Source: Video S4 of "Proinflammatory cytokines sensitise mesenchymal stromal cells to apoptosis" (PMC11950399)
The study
The authors ask which regulated cell death pathways operate in cultured mesenchymal stromal cells (MSCs), and whether exposure to inflammatory cytokines changes this. They use flow cytometry, live imaging and injection of cells into mice.

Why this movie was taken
It is the drug-treated half of a pair; the companion movie (Video S3) shows untreated cells. Human bone marrow MSCs, adherent in a chamber slide, were given a cocktail of BH3 mimetic drugs, small molecules that inhibit pro-survival BCL-2 family proteins (BCL-2, BCL-XL and MCL-1). The dose for this movie is not stated. Single panel: grey is the transmitted-light image; green is Annexin V, which binds phosphatidylserine exposed on the cell surface and can also enter cells whose membrane has ruptured. Spinning disk confocal microscope, 63× objective, 37 °C; tiled fields were collected, so a straight seam may be a stitching artefact. The printed clock runs from 0 to 104 min over 14 frames (about 8 min apart if evenly spaced). There is a white scale bar; its length is not given.

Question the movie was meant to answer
Do the shape and Annexin V staining of MSCs change during drug treatment, and if so how, when and where?

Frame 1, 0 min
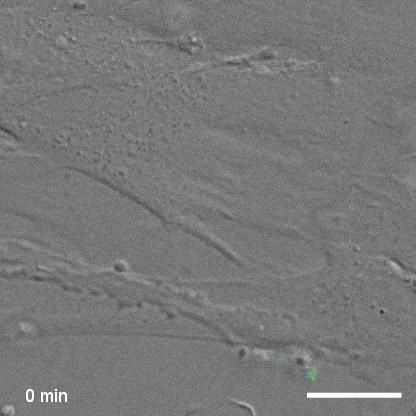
These bone marrow stromal cells are still alive in form: spread thin, stretched across the slide and held out by adhesions and actin tension. The broad central cell is so flat that it is visible mainly by one thick edge, faint ridges that are probably stress fibres or membrane folds, and a field of granules that are probably vesicles, lysosomes or lipid droplets. Below it, a narrower cell has an irregular, knobbly border; this could be ruffling, retraction or early blebbing, and one frame cannot decide.

In healthy cells, flippases keep phosphatidylserine on the inner leaflet, while BCL-2, BCL-XL and MCL-1 restrain BAX and BAK at the mitochondria. BH3 mimetics occupy the groove these guardians use. In other cells, freed BAX and BAK then permeabilise the outer mitochondrial membrane, cytochrome c activates caspases, and caspases drive contraction, blebbing and phosphatidylserine exposure. The experiment asks whether MSCs are held alive by this restraint.

Annexin V now marks only a small patch beside rounded bodies near one end of the narrow cell, probably debris or a locally damaged fragment. The large cell surfaces are unlabelled, so widespread phosphatidylserine exposure has not begun. Clock zero may not be the moment of drug addition.

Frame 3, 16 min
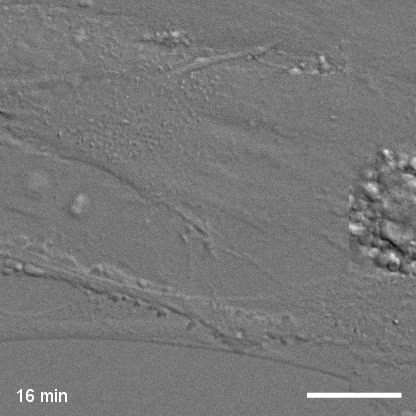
The first cell to collapse does so next to the broad cell: within 16 minutes, its neighbour at the field edge becomes a thick, rounded mass packed with blebs. At 8 minutes this spot shows only curled ridges and a thickened border, so the cell probably retracted first and then blebbed within one more interval. The seam cuts off its near side, hiding its full outline. In other cells, caspases cleave ROCK1, and the resulting actomyosin contraction tears the membrane from its cortex so that cytoplasmic pressure inflates blebs. That probably applies here, though blebbing alone does not prove caspase activity.

The blebs carry no visible Annexin V, so collapse precedes detectable phosphatidylserine exposure, and the membrane has probably not ruptured. The earlier Annexin V patch vanished by 8 minutes, which favours loose debris.

The broad cell stays spread, but part of its thick edge has frayed into short projections, perhaps early retraction. The narrow cell remains elongated with beaded margins, so death is not synchronous.

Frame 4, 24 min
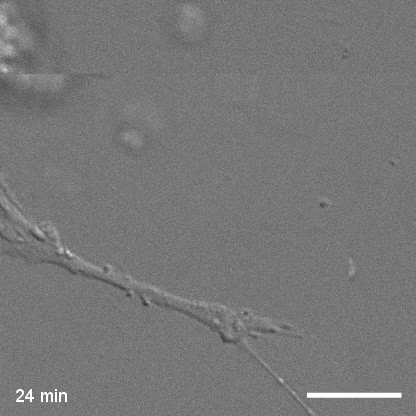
Adhesion fails across the field within one 8-minute interval. The broad cell's flat sheet, with its granules and ridges, is gone, leaving bare slide. A thick, lumpy, out-of-focus mass at the field edge is probably this cell, pulled in and rounded up above the slide, which would fit the fraying seen at 16 minutes as early retraction. The collapse itself fell between frames, so a shift of the field cannot be fully excluded. The blebbed neighbour is also missing and has probably detached, leaving at most small fragments.

The narrow cell still holds on, but its broad margins have drawn into a slim cord with few knobs. A taut thread runs from its end, probably a retraction fibre still anchored to the slide. In other cells, caspases cut focal adhesion proteins such as FAK while actomyosin contracts, which could explain such abrupt release.

No cell shows Annexin V, so shape loss still precedes detectable phosphatidylserine exposure, although detached cells can no longer be scored.

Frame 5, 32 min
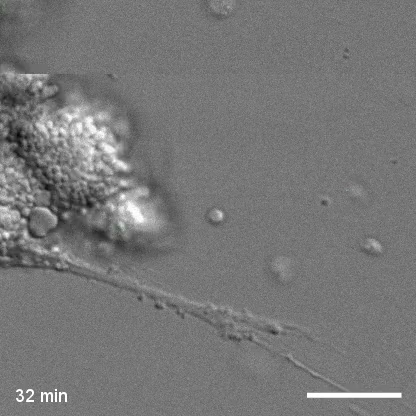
Contracted cells are now gathering into a thick mass against the narrow cell, where there was bare slide 8 minutes ago. A groove divides its cobbled surface, so it probably holds more than one cell body. The broad cell may have been reeled in while still tethered, or cells may have rolled in from outside the field; the gap between frames cannot separate these.

The fine cobbling probably combines crowded blebs with organelles packed together as the cells shrink. One larger, smooth swelling at the mass's base looks like an organelle-poor bleb, where membrane has lifted off the cortex. The narrow cell's cord is no thinner than 8 minutes ago, but it is straighter, its surface knobs sit slightly farther toward the far end, and that end splays into longer retraction fibres. The cord is probably still under tension between the mass and the slide, so this cell has not yet let go. Small round bodies nearby could be shed blebs or debris.

Annexin V shows at most a trace at the mass's lower tip, too weak to call phosphatidylserine exposure.

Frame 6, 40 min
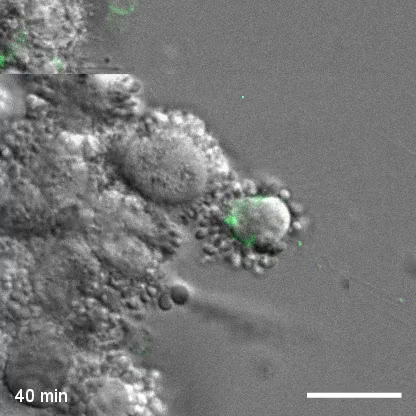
Phosphatidylserine exposure has probably begun, after contraction and blebbing. Annexin V now marks the cell at the tip of the mass in patches, mostly along one side of a smooth, rounded swelling ringed by small blebs. The patchy rim favours local surface exposure over a ruptured cell filling with probe, though a local membrane breach is possible. In other cells, caspases activate the scramblase Xkr8 and inactivate flippases, which would explain the lag. The faint trace at the mass's lower tip at 32 minutes may have been its start. A cell across the seam and a loose body nearby also carry patches or a partial rim, while most of the mass is unlabelled.

The mass now extends much farther over bare slide and holds several blebbed bodies, some with broad, smooth domes that could be large blebs or rounded cell bodies. Cells probably drifted or were pulled in from outside the field. The narrow cell's taut cord is gone, leaving a blurred streak that suggests its anchorage failed and it lifted.

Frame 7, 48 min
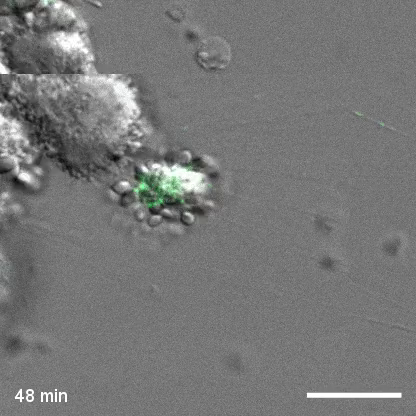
Annexin V binding has spread in what is probably the same tip cell, now nearer the mass. The label was mostly along one side of a smooth swelling; it now covers much of a compact, rough body in coarse patches. Phosphatidylserine exposure is probably extending over its surface. The patches now lie across the body rather than along a rim, so an en face view of the membrane or probe entering through a rupture are both possible. The surrounding blebs look fewer and larger, perhaps by merging, and are largely unlabelled, so exposure is uneven even within one cell.

The neighbouring large blebbed cell shows no clear label, which again puts blebbing before detectable exposure. The mass has withdrawn toward the field edge, exposing bare slide; loosely held cells probably drifted or were pulled together. A thin strand with Annexin V spots is probably a retraction fibre left behind, and a pale, thin-rimmed round body could be a shed bleb.

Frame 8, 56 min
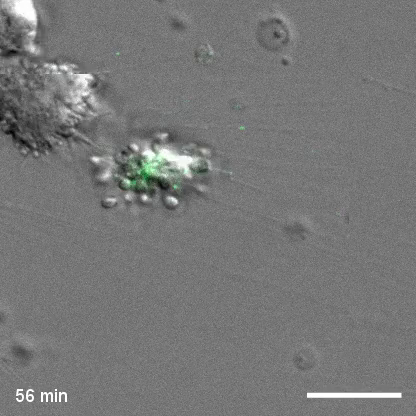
The Annexin V-positive tip cell is loosening its fringe of blebs, though none is clearly released. The blebs, packed around the body 8 minutes ago, now sit as more separate, rounded beads, several with what looks like bare slide between them and the core. They could be on the way to apoptotic bodies, but thin necks out of focus could still connect them, so true fragmentation is not shown. In other cells, actomyosin contraction and loss of cortical support help such pieces to separate.

Annexin V has not increased: it remains patchy over the core, while most outer blebs stay unlabelled. That argues against wholesale flooding through a rupture, but a local breach remains possible. A faintly labelled small round body and scattered specks nearby are probably shed membrane.

The large neighbour is still unlabelled despite its earlier blebbing, so the cells differ in timing. It has drawn away from the tip cell, and its cobbled edge is now coarser, with ridges and a spike pointing across the new gap. The spike is probably a retraction fibre or a stretched tether, suggesting that the two cells had been attached.

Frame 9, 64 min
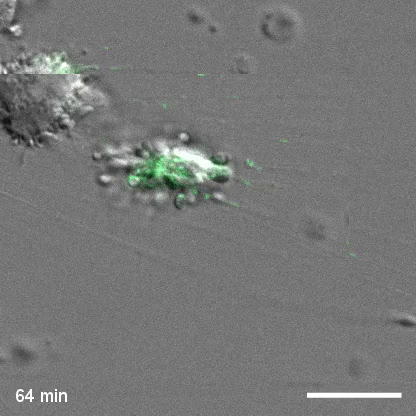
Phosphatidylserine exposure is spreading through the tip cell and has probably begun in its large neighbour. Annexin V now covers more of the tip cell's core, more brightly, and reaches the bleb at its far end and at least one outer bleb below. Many other blebs remain unlabelled, so the fragments still differ; patchy binding favours surface exposure, but probe entering through local breaches is possible.

The neighbour's upper part now carries Annexin V, at least 24 minutes after this mass was seen blebbing. The label stops abruptly at the seam, so a mismatch between tiles in focus, position or timing, or a second cell beyond the seam, could explain the sharp limit.

Thin labelled threads and specks now trail from both bodies across bare slide, roughly in parallel. They are probably retraction fibres left by the once-spread cells, with phosphatidylserine exposed on their membrane. The tip cell's outer blebs have shifted and some look stretched, but none clearly separates.

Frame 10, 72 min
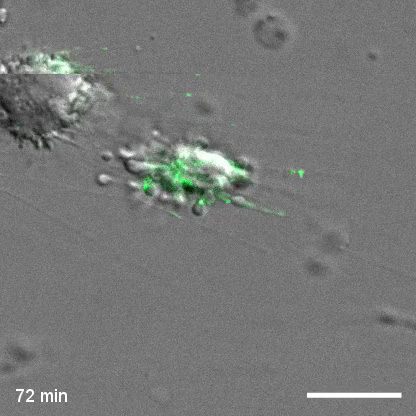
Annexin V binding in the tip cell is both spreading and brightening: the labelled area grows by about two fifths and its summed signal by about half within 8 minutes. Hot spots brighten along with the rest, one on a rounded bleb near the end facing the neighbour, one in the core, and others along the lower edge, but they hold no larger share of the label than before. Exposure is therefore probably rising across the surface, with membrane folds, small breaches or focus adding local peaks. Many blebs stay pale, so the cell has not flooded with probe.

The core has slid away from the neighbour by about a fifth of the scale bar, while one outer bleb stayed almost in place and now trails on a thin stalk. That bleb is probably tethered to the slide, so movement of the body is stretching membrane rather than cleanly releasing an apoptotic body. The labelled thread at the opposite end also looks longer, with an elongated bleb at its base.

The neighbour now shows faint Annexin V just below the seam as well, which favours exposure spreading within one cell and a mismatch between tiles. Its lower border has fine projections, probably blebs and retraction fibres.

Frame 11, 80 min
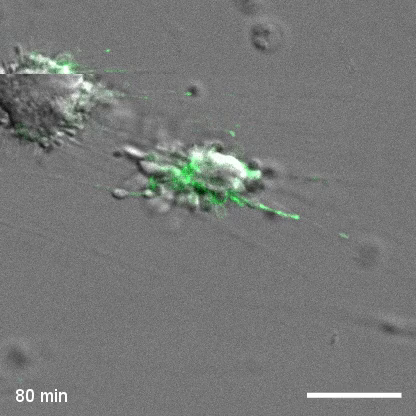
Phosphatidylserine exposure is still spreading over both cells, and the tip cell's label now looks more like surface membrane than a flooded interior. Annexin V outlines a pale bleb on its lower edge as a thin, faint ring with a paler centre, as expected for binding to an intact bleb's membrane. Elsewhere it forms a more continuous band along the core. The bright spot near the end facing the neighbour has fallen back to about its level of 16 minutes ago, so that peak was probably a passing fold or a focus effect.

The thread at the far end is much brighter, with a labelled speck farther along its line, probably the same retraction fibre. The stalked bleb now carries Annexin V on its stalk and has moved as far as the core, so its hold on the slide has probably slipped. It has not separated.

The neighbour now binds Annexin V weakly along its lower fringe of blebs and its side facing the gap, while its centre remains mostly unlabelled. Exposure is therefore probably patchy there too, and behind that of the tip cell.

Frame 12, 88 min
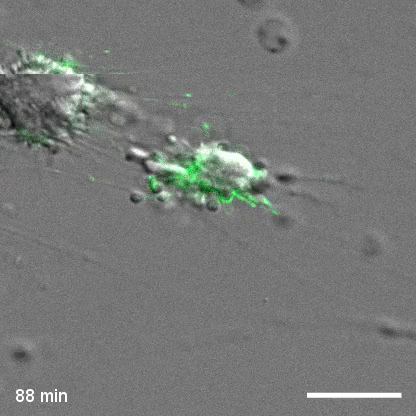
The tip cell is losing its hold on the slide while both cells expose more phosphatidylserine. The labelled thread at its far end, straight and long 8 minutes ago, is now shorter and splayed into kinked strands, and the speck farther along its line is gone. Its tip has drawn back by about a fifth of the scale bar, whereas the core advanced toward it by less than a tenth, so a retraction fibre under tension probably let go and recoiled, though a focus shift could account for part of the shortening.

Annexin V now forms a brighter, wavy line along the lower edge and partly rims a bleb at the end facing the neighbour, so exposure still looks like surface membrane. Several blebs remain pale and the core is not uniformly filled, which argues against wholesale rupture. The stalked bleb again travelled with the core, its stalk shorter, supporting a slipped anchor. A dark bleb at the far end now sits apart, but a trailing thread leaves release uncertain.

The neighbour's label is advancing faster than the tip cell's: it roughly doubles below the seam, mainly along the fringe, and rises by about a quarter above it. Exposure there is still at an early, growing stage. Blurred, rounded protrusions, probably blebs, are more distinct in the gap.

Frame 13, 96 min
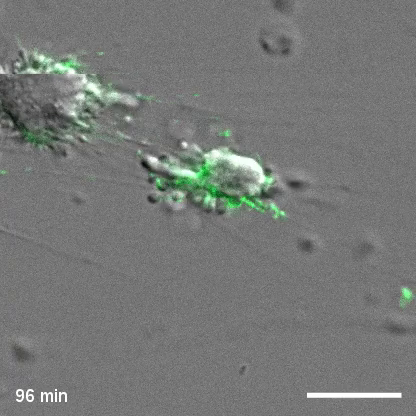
Phosphatidylserine exposure is still advancing in the neighbour, while the tip cell has nearly levelled off. Annexin V now follows more of the neighbour's bristling fringe and the side facing the gap, leaving its centre mostly unlabelled, as expected for surface membrane rather than a flooded interior. The blurred protrusions in the gap have given way to a tapered process tipped by a labelled thread; a bleb may have been drawn out or retracted, though sharper focus at this edge could explain part of the change.

The tip cell has moved farther from the neighbour, carrying its stalked bleb and most others along, so they remain attached. Annexin V speckles a lower bleb, and the far-end thread has become more beaded, probably as slack membrane breaks into swellings. An unlabelled round body beyond that thread is probably the one that lay beside its tip, now drifting free, but the gap between frames leaves its identity uncertain. A brightly labelled fragment has appeared at the field margin, probably debris from elsewhere.

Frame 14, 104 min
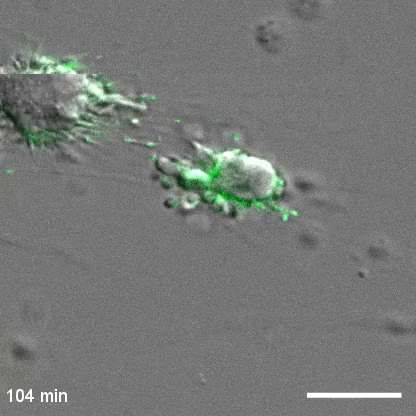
Both dying cells end the movie with phosphatidylserine-rich surfaces but without signs of wholesale rupture. The tip cell's Annexin V has levelled off: it forms a more continuous band beneath the core and edges more of the bleb cluster at its far end, while the core, now a rounder, smoother dome, and several blebs stay pale. The dome could reflect rounding, some swelling or better focus. The whole body has moved farther from its neighbour, taking its stalked bleb and forked thread along, so it is poorly anchored and fragmentation remains incomplete. A pointed process now projects toward the gap, probably membrane drawn out by a tether.

The neighbour has hardly moved, but its Annexin V is still rising, by about a third below the seam and to about twice as much on the side facing the gap. Its process there is now a slender rod, and a nearby thread has gained Annexin V-positive beads, probably a retraction fibre exposing phosphatidylserine. In other adherent cells given BH3 mimetics, retraction leaves such phosphatidylserine-exposing strands on the substrate, and these round up into vesicles (PMC12528690). The bright fragment at the field margin has gone, supporting drifting debris.

The sequence of retraction, blebbing, then patchy phosphatidylserine exposure fits mitochondrial apoptosis, although this movie measures neither BAX/BAK nor caspase activity.

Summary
MSCs stay flat through adhesion and actin tension, and flippases keep phosphatidylserine inside. BH3 mimetics block BCL-2, BCL-XL and MCL-1; in other cells this frees BAX and BAK, and the caspases that follow drive contraction, blebbing and lipid scrambling. Here the cells are spread at 0 min, with Annexin V only on probable debris. A neighbour rounds and blebs by 16 min, and the broad cell's sheet is gone by 24 min. By 32 min a blebbed mass presses against the narrow cell, now a taut cord, which has gone by 40 min. Patchy Annexin V then appears on a cell at the mass's tip. That cell's blebs spread apart by 56 min without clearly coming free, and its label then rises more than fourfold before levelling off at 96 to 104 min. It slides away from its neighbour by most of a scale bar, while the slide itself stays put. The larger neighbour becomes labelled from 64 min, later mainly along its fringe, and is still gaining at the end. At 104 min both remain in place, blebbed and unevenly labelled, without clear wholesale rupture. The pattern fits mitochondrial apoptosis, but BAX/BAK and caspases were not measured.

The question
Yes, both shape and staining change, and shape changes first. Spread cells (0 min) retract and bleb between 8 and 32 min; cell-associated Annexin V is convincing from 40 min and grows from 64 min on, on the body, some blebs, fringes and thin threads. The untreated companion (Video S3) supports a drug effect: over 91 min its cells stay spread, none collapses into a blebbed mass, and Annexin V stays on a few specks, under 2% of the summed signal seen here at the end, although display settings may differ. In the other pair, drug-treated parental MSCs collapse and bleb within about 20 to 40 min (Video S1), whereas apoptosis-deficient MSCs given the drugs stay spread through 240 min (Video S2), so the collapse depends on apoptotic machinery there, and probably here. Limits remain: cells moved between frames, so the late labelled cells cannot be traced securely to those spread at 0 min; few cells are visible, a seam cuts one, and clock zero may not be drug addition. The Annexin V background is displayed as exactly zero, so weak early label could be hidden.

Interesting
1. The first blebs (16 min) and the first convincing label (40 min) are 24 min apart, but on different cells. The neighbour probably waited at least as long, blebbing by 40 min and labelled at 64, whereas the tip cell may have lagged by 8 min or less. Contraction may need less caspase activity than scrambling does. I am fairly sure of the order, unsure of the lag per cell and of its cause. Test: follow single cells with a caspase reporter and Annexin V, with caspase or ROCK inhibited.

2. Label favours the fringe and lower edge, while the neighbour's centre, the tip cell's smooth core and several blebs stay pale (80, 104 min). Scramblase activity or membrane supply may be local, though focal plane and probe access could mimic this. The pattern is fairly sure, the mechanism a guess. Test: z-stacks with a general membrane dye, a viability dye and tagged Xkr8.

3. Labelled threads and beads trail over slide the cells have left. They resemble the "footprint of death": in other adherent cells given BH3 mimetics, ROCK1-driven retraction leaves phosphatidylserine-exposing strands that round into vesicles and are engulfed by macrophages (PMC12528690). I am moderately sure they are membrane; whether MSC threads form such vesicles or signal to phagocytes is untested here. Test: label membrane and F-actin before treatment, image the slide plane faster, then add macrophages.

